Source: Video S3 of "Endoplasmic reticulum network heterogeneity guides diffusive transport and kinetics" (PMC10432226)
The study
The authors image the peripheral ER of cultured COS7 cells, extract its tubules and junctions as a network, and combine live imaging with calculations and simulations to ask how the shape and movement of this network bear on the diffusion and encounters of proteins within it.

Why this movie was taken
It supplies a measurement from living cells for a computer model of a changing ER network. COS7 cells were transfected with KDEL_Venus, a fluorescent ER marker, shown in gray; no other treatment is described. Single panel, one region of the tubular ER about 10 x 10 µm (228 x 228 pixels, so roughly 0.044 µm per pixel). Imaged on a Zeiss LSM 880 confocal microscope, about 0.315 s per frame, 200 frames. The clock printed at the top runs from 0.000 to 62.884 s. There is no scale bar in the frames shown.

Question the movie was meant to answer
Over about one minute, does the arrangement of ER tubules and junctions change, and if so, in what ways, where and how often?

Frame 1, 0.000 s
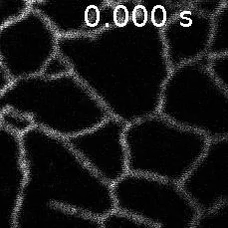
The peripheral ER of this COS7 cell is a continuous membrane system of tubules joined at junctions, and KDEL_Venus, an ER-retained protein expected to fill the lumen, traces the space through which soluble ER proteins diffuse. In other work, reticulons and REEPs curve the membrane into tubules roughly 100 nm wide, so the widths here are mostly optical blur. Motors and growing microtubule tips pull out new tubules, atlastin fuses them into three-way junctions, and membrane tension shortens tubules and slides junctions. Extension with fusion would add loops; retraction or junction merging would remove them. The movie asks how often such rewiring happens within a minute, which matters because each link is a possible route for proteins to meet.

At the start the network is well connected: mostly three-way junctions join fairly straight tubules around polygons of cytoplasm about 2–4 µm across, as expected for tubules under tension. Two loops are much smaller, a triangle with sides near 1 µm and a narrow loop to its lower left. Tension could probably close these most easily. One tubule near the lower edge ends freely, and it may be growing, retracting or leaving the focal plane. A single frame cannot tell which.

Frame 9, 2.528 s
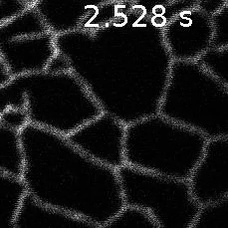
The ER adds links within 3 s. The free tubule near the lower edge was growing: it advances almost 1 µm by 0.316 s, and by 0.632 s it meets the long tubule on its left, closing a polygon. It does not stop there. A stub appears on the far side at 0.632 s, and by 0.948 s a tubule runs on to the left edge, so one tip probably crossed the contact and kept going. The four-way crossing then separates into two junctions about 0.6 µm apart, which suggests fusion, probably by atlastin, rather than simple overlap.

Two sprouts then emerge. One from the upper-left junction is visible by 2.212 s and now extends nearly 2 µm into the neighbouring polygon; the other rises about 1 µm from the narrow loop. Both still end freely. Extension near 3 µm/s exceeds typical microtubule growth, so motors pulling along existing microtubules are the likelier cause; in other COS7 cells ER tubules grow at about 1 µm/s on average, with a broad spread (PMC11494354).

Meanwhile two lower-central junctions slide together until the tubule between them has almost vanished, consistent with tension shortening it. The small triangle persists.

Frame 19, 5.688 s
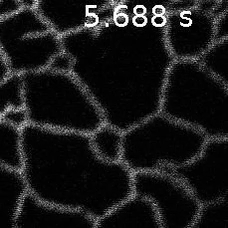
The ER now rearranges mainly by sliding junctions rather than by growing tubules. Between about 3.5 and 4.7 s, the left junction of the central loop moves about 1 µm inward and then holds, so that loop shrinks to roughly 1.2 µm across but stays open.

The two nearly merged lower-central junctions stay as a four-way crossing until about 5.1 s. By 5.688 s they have separated at right angles to their old link: tubules that met different partners now share junctions, with a new connector about 0.8 µm long. This swap resembles a T1 neighbour exchange in foams. It changes routes without adding or removing a loop, and unbalanced tension probably drives it. The lower-right junction also slides about 1 µm along its tubule.

One link is added: the sprout from the narrow loop reaches the arched tubule above by about 4.7 s and remains attached, probably by fusion. The upper-left sprout merely fluctuates in length, still free, and the small triangle persists.

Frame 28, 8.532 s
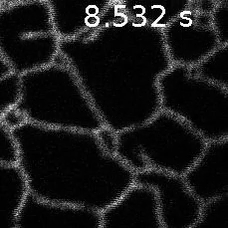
The ER's smallest loop collapses here. The small triangle, clearly open at 5.688 s, shrinks to less than a third of its area by about 6.6 s, leaving only a faint gap that still flickers at 8.532 s. Tension probably shortened its sides and drew the three junctions together, so the loop is nearly but not certainly closed. The central loop is following it, narrowing to a slit about 0.5 µm wide but still open.

The T1-like swap holds: the connector it made lengthens from about 0.7 to 1.2 µm, as expected if tension keeps pulling the new junctions apart. Below it, the older tubule to the next junction shortens to roughly 0.5 µm, and the lower-right junction slides about 1 µm back, so these positions are not yet stable. Near that junction, a sprout about 1 µm long at 6.32 s withdraws within a second, and at 8.2 s another emerges from the same tubule, closer to the swap. Without a partner to fuse with, such a sprout adds no link.

A formerly straight tubule on the upper right develops a kink from about 7 s that persists, suggesting a local sideways pull, perhaps from a motor or an organelle contact.

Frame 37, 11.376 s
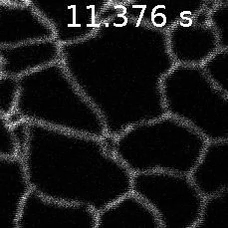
The ER completes another link here: the long-lived free sprout from the upper-left junction finally lengthens. It advances about 1 µm between roughly 9.5 and 10.4 s, then persists as a straight tubule crossing its polygon to the field's edge. The straightness suggests that its tip is held, by a partner or a motor, but any fusion site lies at or beyond the edge. The renewed, directed growth after seconds of fluctuation probably reflects a motor engaging a microtubule. The sprout near the T1-like swap, by contrast, withdrew within 0.3 s.

The triangle's last gap disappears by about 9.2 s, so the ER has lost its first loop. Below the T1-like connector, which stays at 1.0–1.2 µm, the older tubule nearly vanishes, then lengthens again to about 0.9 µm with the same partners, so no second swap follows. An upper-right connector likewise lengthens to about 1 µm as a junction slides.

The central loop reopens, then shrinks to a barely resolvable gap. Below the narrow left loop, which has also flattened, a new tubule grows upward from a junction on the long left tubule at about 2 µm/s, reaches the tubule above by 11.376 s and encloses a slender loop whose persistence is untested.

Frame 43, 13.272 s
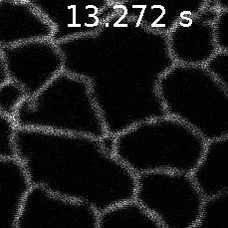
The ER loses both small left-hand loops. The narrow loop contracts to a filled junction by about 12.0 s, and the slender loop below it is gone by about 12.3 s. There the new tubule disappears from its upper end first and leaves a short stub at the junction it grew from, so it probably detached and withdrew instead of merging sideways; contact for nearly a second had not secured it. The narrow loop's collapse, like the triangle's, is consistent with tension removing small loops, although the central loop again resists, reopening slightly.

Just above, a junction slides roughly 1 µm inward, enlarging one polygon at its neighbour's expense without changing the connections. By 12.96 s a stub about 0.5 µm long emerges there, still free.

The long diagonal tubule, straight until about 12.6 s, bows and then kinks sideways by roughly 0.7 µm. Tension alone should straighten it, so a motor or moving organelle is probably pulling or pushing on it. The T1-like connector is about 1.3 µm long, so the swap looks increasingly stable, and the older tubule below it lengthens to about 1.2 µm.

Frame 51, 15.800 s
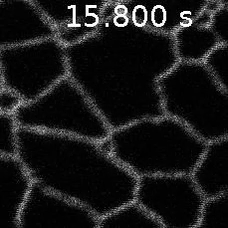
The ER mostly relaxes under tension here, with no clear gain or loss of a link. The kinked diagonal tubule snaps straight by 13.588 s, recoiling about 0.7 µm within one frame interval, and stays straight. Such recoil suggests that whatever was pulling or pushing on it, probably a motor or organelle, let go and membrane tension took over. A brief sharp kink in the arched tubule relaxes by 14.220 s too. The left-hand stub finds no partner and is absorbed by 14.536 s, leaving the tubule there nearly straight.

The upper-left crossing resolves into two three-way junctions, about 0.6 µm apart by 15.800 s. Three-way junctions balance tension more stably, but this connector is too new to call lasting. The T1-like connector holds near 1.3 µm and the older tubule below it near 1.2 µm, supporting the swap's stability. The loop at the left edge contracts by roughly a third, and the central loop narrows again to a barely resolvable gap; neither has clearly closed.

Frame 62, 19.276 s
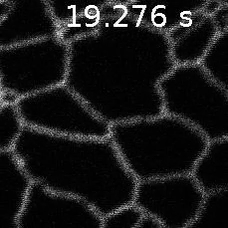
The ER loses its central loop here and also makes two new tubules that cross polygons. The central loop's gap, which flickers on the way, is gone by about 17.4 s and stays closed, leaving two three-way junctions joined by a connector about 0.6 µm long. It reopened before, so lasting fusion is unproven, but tension has apparently removed another small loop.

Beside the tubule below the T1-like swap, a sprout about 0.5 µm long at 16.432 s lengthens at roughly 1 µm/s and reaches the lower side of its polygon by 17.696 s, enclosing a slender loop. That loop narrows at 18.012 s and is gone by 18.644 s. The new tubule probably zipped sideways into its neighbour, though withdrawal is possible. The earlier slender loop was also short-lived, so contact alone does not secure a lasting link.

At the upper right, a tubule enters the loop from its far corner by about 18.0 s and spans it by 18.644 s, dividing it. By 19.276 s it lies close to the loop's upper side and may be about to zip into it. The left-edge loop shrinks to a barely resolvable gap. A new branch near the lower edge is untested.

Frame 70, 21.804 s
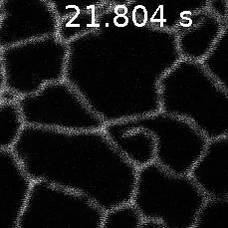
The ER pulls out a fast new tubule that has yet to find a partner. A stub beside the tubule below the T1-like swap is visible at 19.592 s. By 20.224 s a free sprout about 1 µm long rises from the lower side of the polygon above, perhaps the same membrane after crossing that side. It nearly reaches the opposite tubule at 20.540 s, advancing at roughly 2–3 µm/s, which again suggests motor pulling. Rather than clearly joining there, its tip turns and curls back, leaving a free hook over 2 µm long by 21.804 s. A curved microtubule or moving organelle probably steers it; near-contact was evidently not enough for a stable link.

The sprout's base draws the lower side into a peak, suggesting that the growing tubule transmits force, and the tubule below lengthens to about 1.4 µm.

The connector left by the central loop shortens into a four-way crossing, with no reopening so far. At the upper right, the tubule that had divided the loop merges into the loop's upper side by about 20.2 s, probably by zipping, although the clock hides part of it. The lower-edge branch persists although its junction shifts.

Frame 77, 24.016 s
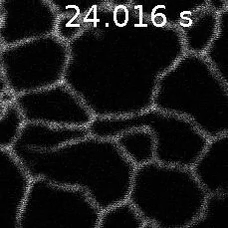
The ER turns the free hook into a new link, then keeps growing beyond it. The hook's tip meets the diagonal tubule below the central crossing by 22.436 s and bows it outward by 22.752 s. By 23.384 s a free sprout about 1 µm long continues beyond the contact in the same direction. It reaches nearly 3 µm by 24.016 s at roughly 2–3 µm/s, its tip close to the left-hand tubule but not clearly joined. One motor-held membrane tip probably ran along a microtubule throughout, supporting the earlier guess that it also crossed its polygon's lower side.

The contact then separates into two three-way junctions joined by a segment about 1 µm long. That suggests real fusion and zipping rather than mere overlap, and it divides the polygon, adding a loop about 1.3 µm across.

The central crossing likewise resolves into two junctions about 0.5 µm apart, shifted toward the sprout, probably by its pull. The kinked upper-left tubule straightens under tension.

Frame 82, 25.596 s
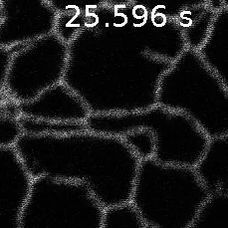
The ER completes another link here: the fast sprout meets the left-hand tubule and stays attached. Its tip hovers beside that tubule from about 24.3 s, with contact unclear, until 25.596 s, when the whole tubule lies straight and joins it about 0.7 µm below the neighbouring junction. That sudden straightening suggests that the end became anchored, probably by fusion, and tension took up the slack. It closes a slender loop about 0.5 µm wide, like two that vanished earlier, so its survival is untested. The loop formed by the hook already shrinks by about a third, as tension would predict.

A new free sprout leaves the upper-right tubule. The tubule bows to that side at 24.648 s, then a stub appears by 24.964 s and reaches about 1.3 µm by 25.596 s, growing at over 1 µm/s. The preceding bow suggests that a motor pulled on the wall before drawing out the tubule.

The upper-left polygon's outer side slides inward about 0.4 µm. By 25.596 s a tubule also runs from its upper end beneath the polygon's upper side, enclosing a narrow slit.

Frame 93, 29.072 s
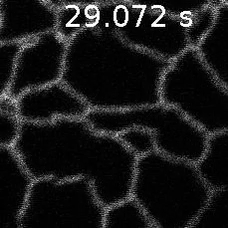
The ER erases the slender loop that the fast sprout closed, and it does so by zipping. The two nearly parallel tubules first touch part-way along by 26.860 s. The remaining pocket at their left end is gone by 27.176 s, and the merged stretch then spreads toward the central junctions. By 29.072 s a single tubule runs there, and the sprout's remainder branches off close to the central junction. That moves the branch point nearly 3 µm in about 2 s without the sprout withdrawing, so zipping becomes likelier for the slender loop lost at 18.6 s too. Tension probably drives it, since merging shortens total tubule length.

The slit beneath the upper-left polygon's upper side goes the same way: it widens until about 28.4 s and is closed by 28.756 s, leaving one thick tubule. The polygon's outer side meanwhile slides about 0.4 µm further inward. The hook-made loop, by contrast, stays open at about 1 µm.

The upper-right sprout grows haltingly: it reaches about 2 µm, slips back by 26.860 s, then extends to nearly 3 µm. A motor losing and regaining its grip would explain this. The printed clock may now hide its tip, so a new link is unproven.

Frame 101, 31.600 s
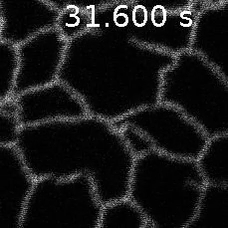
The ER swaps connections at its central crossing while losing a loop at the upper right. The two central junctions, about 0.5 µm apart, merge into a four-way crossing by about 30.3 s. By 31.284 s they have separated at right angles, so the two left-hand tubules share one junction and the two right-hand ones share another, joined by a connector now about 1 µm long. This is a second T1-like exchange, probably driven by tension and helped by the right-hand tubules zipping together.

At the upper right, two converging tubules give way to one by 31.284 s, removing the loop between them. Zipping is again likely, though the clock hides part of it. The hook-made loop also yields: its bent side straightens and it narrows to roughly 0.5 µm, still open.

The upper-right sprout is clearly still free: its tip reappears at 29.388 s and then fluctuates, leaving about 2 µm now. Another free sprout, about 0.8 µm long, emerges at the lower-right junction.

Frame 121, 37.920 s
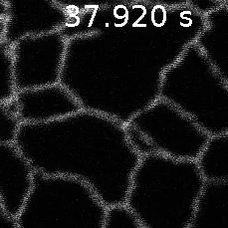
The ER mainly gives up unpartnered growth here, and tension straightens what is left. The upper-right sprout, still about 2 µm long at 32.548 s, shortens to roughly 1 µm by 33.812 s and is gone by 35.708 s. After some 10 s of halting growth it never fused; a motor losing its hold would let membrane tension reel it in. Its parent tubule straightens and its base disappears into a three-way junction. The lower-right sprout also withdraws by 33.812 s. Neither loss changes the number of loops.

The second T1-like swap holds: its connector lengthens from about 1 to 2 µm, strengthening the case for a tension-driven exchange. The hook-made loop stays open as a slit, its corners drawing together without closing.

On the lower left, a tubule bent sharply until 36.972 s relaxes into a smooth arc by 37.920 s, probably released from a local hold. A junction also appears at the bottom edge, either newly made or slid into view.

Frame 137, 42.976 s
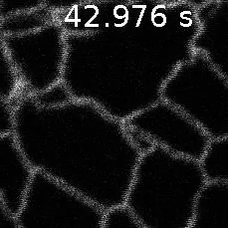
The ER sends a fast new tubule through three neighbouring polygons, remodelling the left side before its tip withdraws. The sprout starts from the upper-left polygon's outer side at 38.868 s, meets that polygon's lower side by 39.500 s, and by 40.448 s has crossed the small polygon below and extends nearly 2 µm into the next. That is roughly 3 µm/s, again suggesting motor pulling along a microtubule. Its tip gains about 0.6 µm more and nearly touches the tubule below at 40.764–41.080 s, but makes no lasting link there. It shortens from 41.396 s and is gone by 42.976 s, probably because the motor let go.

Its trailing part, however, changes the network. In the upper-left polygon it apparently zips into the side it left; in the small polygon the crossing stretch stays, becoming the near side of a loop about 1 µm across. Persistence after the tip has gone suggests fusion at both contacts. Beside that loop lies a dense patch, either crowded, unresolved tubules or a tiny sheet.

Three shorter sprouts elsewhere withdraw unpartnered. The hook-made loop narrows from its upper end but stays open; the second T1-like connector persists. The lower-left arc straightens under tension, whereas the upper-right junction is newly pulled into a kink.

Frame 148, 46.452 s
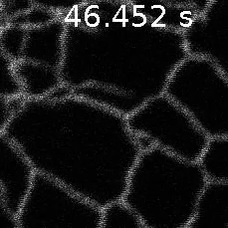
The ER builds new links across the upper-left polygon, where the previous sprout left none. A tubule leaves the polygon's left side by 43.608 s and reaches about 1.5 µm by 43.924 s, slips back to roughly 0.5 µm by 44.556 s, then spans to the right side by 45.188 s. Success on the second advance suggests a motor losing and regaining its hold. A second tubule grows down from the upper side and meets it by 45.820 s. Both persist, probably through fusion, splitting the polygon into three, though crossing without fusion remains possible.

Another sprout emerges near this polygon's lower-right junction by 45.820 s and reaches nearly 3 µm by 46.452 s. Growth at roughly 2.5 µm/s again suggests a motor; it runs beside the arched tubule, still free and well placed to zip into it.

Tension meanwhile shrinks small loops. The 1 µm loop below flattens to a slit, and the hook-made loop zips from its upper end to a triangle about 0.5 µm wide. The upper-right kink relaxes by 44.872 s. The dense patch loosens into separate tubules, favouring crowding over a sheet.

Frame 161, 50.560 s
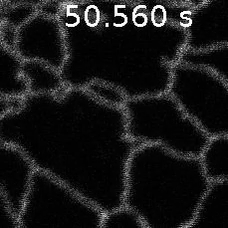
The ER converts the free sprout beside the arched tubule into a link. The sprout runs above the second T1-like connector, which is now the arched tubule, and its tip meets the next tubule, which leads toward the upper right, by 47.084 s. By 47.716 s that tubule is bent at the contact, so the attachment bears force and is probably fused. The contact then slides into the connector's right-hand junction, giving a four-way crossing by about 49.9 s. The slender loop between sprout and connector shortens from its left end, apparently by zipping, to about 1.7 µm, still open. The hook-made loop shrinks to a faint gap.

At the upper right another tubule grows inward from the field's edge: absent at 48.348 s, it extends nearly 1 µm by 48.980 s and joins near the upper-right junction by 49.296 s, at about 3 µm/s. A stub emerges opposite by 49.928 s, probably the same membrane continuing past its contact. Two other sprouts fail. One from beneath the clock comes close to the upper-right tubule at 48.032 s and is withdrawn within 0.6 s; one on the left, nearly 2 µm long at 49.296 s, withdraws within 0.7 s.

In the upper-left polygon the cross-tubule persists, supporting fusion, while its vertical partner shifts toward the left side and narrows that compartment.

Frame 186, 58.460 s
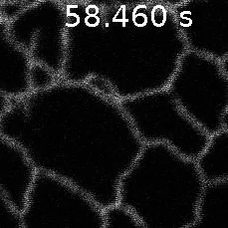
The ER mainly consolidates here: membrane tension zips recent links, closes small loops and straightens bends. The hook-made loop's faint gap is last seen near 53 s and is gone from about 53.4 s, so that loop survived some 30 s. The flattened slit below the upper-left polygon, made by the crossing sprout about 11 s earlier, closes by about 51.5 s. In that polygon, the vertical tubule merges with the left side by about 51.2 s, shutting most of its narrow compartment.

At the upper right, the stub is absorbed, and the two tubules leaving toward the edge first share a junction, then zip from about 55.9 s. By 57.196 s one tubule runs there and branches about 1.5 µm farther out. The link moves rather than disappears, as when the fast sprout zipped earlier.

Below the cross-tubule, the loop stays roughly square until 55.932 s, then contracts to a triangle about 0.7 µm across as the cross-tubule's right end slides into the neighbouring junction. The tubule leading from the slender loop toward the upper right straightens to about 1.8 µm, while the slender loop fluctuates but stays open.

Growth continues: by 58.460 s two free sprouts, each about 1 µm long, extend above and below the triangle, nearly in line with its left side. They may follow one microtubule, though none is labelled.

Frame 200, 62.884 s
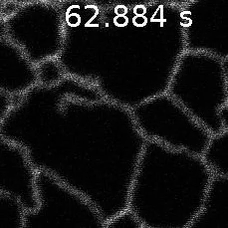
The ER ends the movie still remodelling. Its two free sprouts fail: the upper is gone by 59.092 s, while the lower reaches the tubule below at 59.092–59.408 s, lets go by 59.724 s and is gone by 62.252 s, so brief contact again makes no link. A new sprout leaves the right end of the slender loop by 59.092 s and reaches about 1.6 µm by 60.040 s, probably motor-pulled. It then slows, and its tip curls into a hook, still free.

At the same place the four-way crossing resolves into a third T1-like swap. By 59.724 s the slender loop's two sides share one junction, the tubules toward the upper right and downward share another, and a connector about 1 µm long joins them. The new sprout probably helped pull the junctions apart.

The slender loop itself fills by about 60.7 s, probably by zipping. The triangle instead reopens into a four-sided loop as the tubule above slides along the cross-tubule, so tension can also widen a loop. At the lower left, a tubule is pulled into a sharp kink.

Over the minute, then, rewiring recurs every few seconds: growth with likely fusion adds links, zipping and collapse remove loops, and junction sliding swaps partners, while many larger polygons persist.

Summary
The peripheral ER of this COS7 cell is a connected network whose KDEL_Venus-filled tubules are repeatedly extended, joined and shortened. Fast sprouts (2–3 µm/s at times) probably follow motors along existing microtubules, and persistent contacts suggest fusion, perhaps by atlastin. Membrane tension probably straightens tubules, slides junctions and zips neighbours together; neither forces nor proteins were measured.

Growth closed a lower polygon by 0.6–0.9 s and bridged another by 4.7 s. One fast sprout curled, attached and grew onward between 19.6 and 25.6 s, but its last link zipped away by 29.1 s. Junctions swapped partners near 5.1–5.7, 30.3–31.3 and 59.1–59.7 s. Small loops closed near 9.2, 12.0, 17.4, 51.5 and 53.4 s. New links crossed the upper-left polygon by 45.8 s, while many unpartnered sprouts withdrew. By 62.884 s the central and left connections were largely redrawn, with a large central polygon, whereas polygons at the right and lower right kept recognisable neighbours.

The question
Yes, the arrangement changes. Links form after tubule growth (0.6, 4.7, 22.4, 40, 45–47, 49 s), small loops collapse or zip shut (9.2, 12, 17.4, 27–29, 51.5, 53.4, 60.7 s), and junctions swap partners (5.7, 31.3, 59.7 s). Junction sliding and failed sprouts also occur. Changes concentrate in the left and central network, while larger polygons mostly deform. By eye, about fifteen apparent links, roughly a dozen loop losses and three swaps give about one event every 2 s per 10 × 10 µm. The movie clearly answers whether and how, but only partly how often: this is one region, the edges and clock hide events, and contact cannot prove fusion.

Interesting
1. A sprout can pass several tubules: the first one apparently continued to the field's edge (0.6–0.9 s), the hook's tip continued beyond its contact (22.4–24.0 s), and another crossed two polygon sides (39.5–40.4 s). One microtubule track could therefore wire several polygons, although a moving organelle can also pull ER tubules (PMC11494354). Moderately sure; label microtubules and organelles, disrupt microtubules or inhibit motors, and test luminal continuity with photoactivated protein.

2. Zipping relocated a branch point nearly 3 µm in about 2 s (26.9–29.1 s) without the sprout withdrawing. New links could thus be rapidly moved along the network, which might alter diffusion routes. Fairly sure of the movement, less sure the tubules fully merged; super-resolution imaging with a membrane marker would distinguish merger from close pairing.

3. Small loops differ greatly in lifetime: the triangle closed within about 9 s, whereas the hook-made loop lasted some 30 s, and the central loop reopened before closing. Organelles or junction proteins such as lunapark might hold some open. The difference is clear, the cause a guess; co-image organelles and lunapark, then deplete lunapark and measure many loop lifetimes.

